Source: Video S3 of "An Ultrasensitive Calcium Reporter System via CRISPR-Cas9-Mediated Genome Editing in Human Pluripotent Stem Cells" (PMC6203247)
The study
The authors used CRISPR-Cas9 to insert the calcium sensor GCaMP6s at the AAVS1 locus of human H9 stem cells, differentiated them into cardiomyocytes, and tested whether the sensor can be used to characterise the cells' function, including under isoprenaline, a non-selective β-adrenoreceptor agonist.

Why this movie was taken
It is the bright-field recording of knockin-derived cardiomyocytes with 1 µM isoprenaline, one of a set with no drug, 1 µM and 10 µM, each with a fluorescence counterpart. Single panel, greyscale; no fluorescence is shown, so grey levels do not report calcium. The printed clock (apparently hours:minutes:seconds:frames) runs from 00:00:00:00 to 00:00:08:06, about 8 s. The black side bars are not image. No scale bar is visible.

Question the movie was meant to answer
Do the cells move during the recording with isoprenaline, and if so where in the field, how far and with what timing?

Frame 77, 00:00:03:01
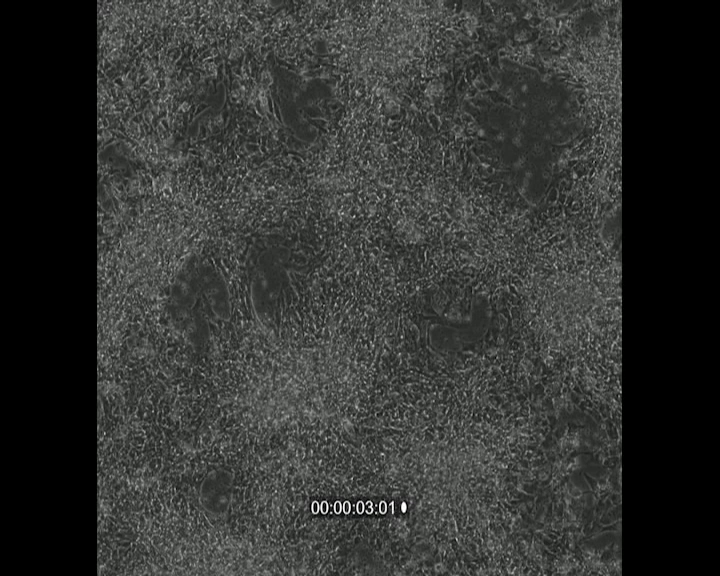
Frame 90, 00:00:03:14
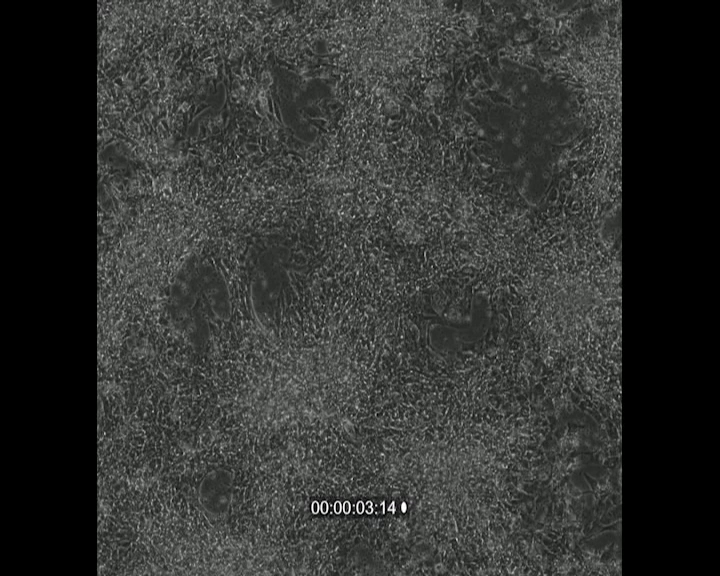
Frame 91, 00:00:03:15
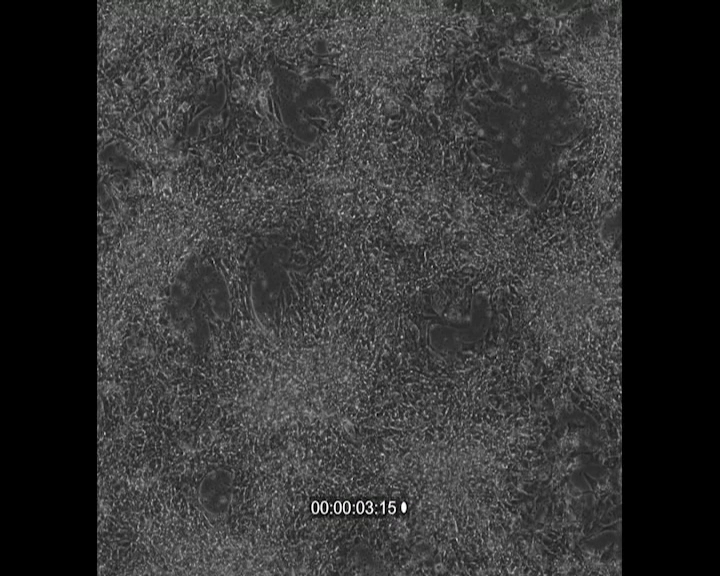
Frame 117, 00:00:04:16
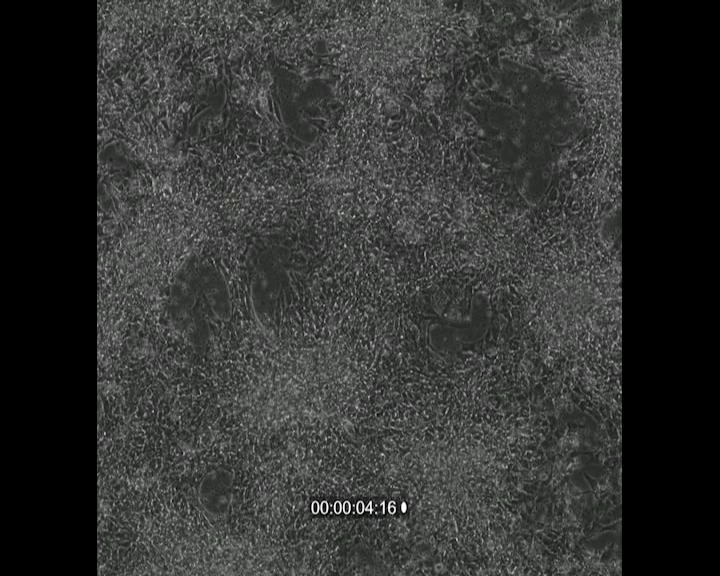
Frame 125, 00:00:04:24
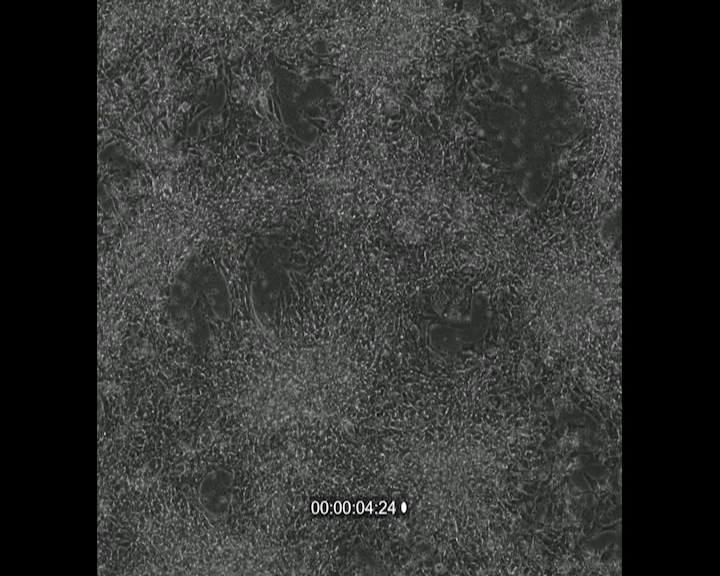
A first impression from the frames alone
Regional relaxation is staggered in the same order in all four beats. The notes record early release around the L-shaped opening, with the dense tissue above the paired openings still displaced, at 00:18, 02:24, 05:09 to 05:11 and 07:15. Repetition makes noise unlikely. If release order only followed activation order, every region would have the same twitch length. If late regions also hold longer, the cells differ in calcium decay, SERCA or phospholamban activity, myofilament type or attachment. β-adrenergic stimulation would normally shorten relaxation through PKA, so an uneven response to the drug is one possible source of the stagger.

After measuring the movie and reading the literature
One patch springs back while still contracting
In a beating sheet of human heart cells, a patch just below an L-shaped gap moves back early in all four beats while the patch itself is still shortening, so its early return does not show that its cells relaxed early.

First, what went against the claims. The first reader's early release around the L-shaped opening is not there: that tissue keeps as much displacement as tissue above the paired openings. My own wider idea, that early-returning tissue is generally still contracting, also failed: only 50% of the earliest windows do so, against 49% of the field. The strain-calcium correlations mostly vanish once predicted motion error is removed.

What remains is local. Just below the L, the sheet moves back earlier than above the paired openings in four of four beats at 1 µM isoprenaline, by two trackers, and then passes its rest position. Motion is tiny, about 0.4 pixel, and the video refreshes only every two or three frames. The early return recurs in four of four beats at 10 µM and none of two without drug. Right-mid tissue is also early at 1 µM but late at 10 µM.

The inferred cause, faster or drug-uneven relaxation, is not supported. Displacement shows where tissue is carried, not whether it contracts. Below the L, local strain is a stretch at onset and a shortening beyond plateau level during release, in ten of ten beats across the three bright-field movies. In the separate 1 µM fluorescence movie of the same field, its calcium falls 32-74 ms after the field average in five of five beats, beyond an estimated motion error of up to 13 ms. At 10 µM the lag is 8-22 ms, close to that error, so I claim only that it is not early.

The simplest reading is that neighbours pull this patch outward at onset and let go while it still shortens. That is an inference for one patch. The other early region, right-mid, does not show late shortening: it is stretched at plateau and un-stretches. Activation delay may contribute, and update steps near 0.1 s cannot exclude it. Forces, attachment and relaxation proteins were not measured.

The paper states that strong regions pull weaker ones into dilation, and maps it in Fig 4B. Fig 4C dips below baseline after each beat and Fig S4 shows a second small peak, neither discussed in the text, now read in full. The nearest known work, PMC9299844, reports such regional stagger in monolayers on rigid surfaces with a mechanical model. Left as new is one patch with early displacement, late shortening and calcium that is not early. A decisive test films calcium and strain together at over 50 frames per second, on stiff and soft substrates.

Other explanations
1. Activation delay plus mechanics as the main cause, about 20%. For: early-moving regions tend to release early (rho -0.47), calcium rise and fall track each other (0.78). Against: release against calcium rise -0.17, against fall 0.00; below L rises late yet releases early. Sampling is too coarse to exclude it.
2. Regional difference in intrinsic relaxation (SERCA, phospholamban, isoform), about 5%. For: displacement ends first. Against: calcium does not fall early at 1 µM (5/5 beats) and the patch is still shortening (4/4). No staining exists; proteins untested.
3. Uneven isoprenaline response, about 5%. For: below-L displacement is early in 8/8 drug beats and 0/2 drug-free beats. Against: late shortening is present in 2/2 drug-free beats; drug-free motion is small (0.19-0.24 px) and the comparison is one field.
4. Tracking or compression error, about 5%. For: motion below 0.5 px, held frames. Against: two trackers, four beats, and overshoot.

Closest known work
Nearest, PMC9299844 (opened by passages): hiPSC-cardiomyocyte monolayers on rigid surfaces show multiphasic, region-specific contraction with differing start times and durations despite uniform action potentials; a model has stronger cells stretching weaker neighbours; isoprenaline did not change the profile. Same: regional stagger explained by cell-cell mechanics. Left as new: one patch whose displacement returns early while it is still shortening, with calcium from the same field not early.
PMC7511828 (opened by passages): relaxation starts at the sheet centre and contraction order need not follow excitation; they suggest fast calcium uptake or passive stretch. Differs: no calcium imaging in the passages read.
PMC10716988 (abstract only): early shortening then rebound stretch in ventricles.

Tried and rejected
Macroblock or held-frame artefact as cause: rejected, kept as timing limit. Early release around the L opening: rejected; the early calcium fall there (-28 to -70 ms in 4 of 5 beats) comes from a dim opening, dF/F 0.19. Calcium decay as driver of release order: rho 0.00. Field-wide strain-calcium link: rejected after motion correction. General rule that early-releasing tissue is still shortening: rejected. Local twitch duration from bright field: too few updates. Lag-error SD from motion 7-24 ms.

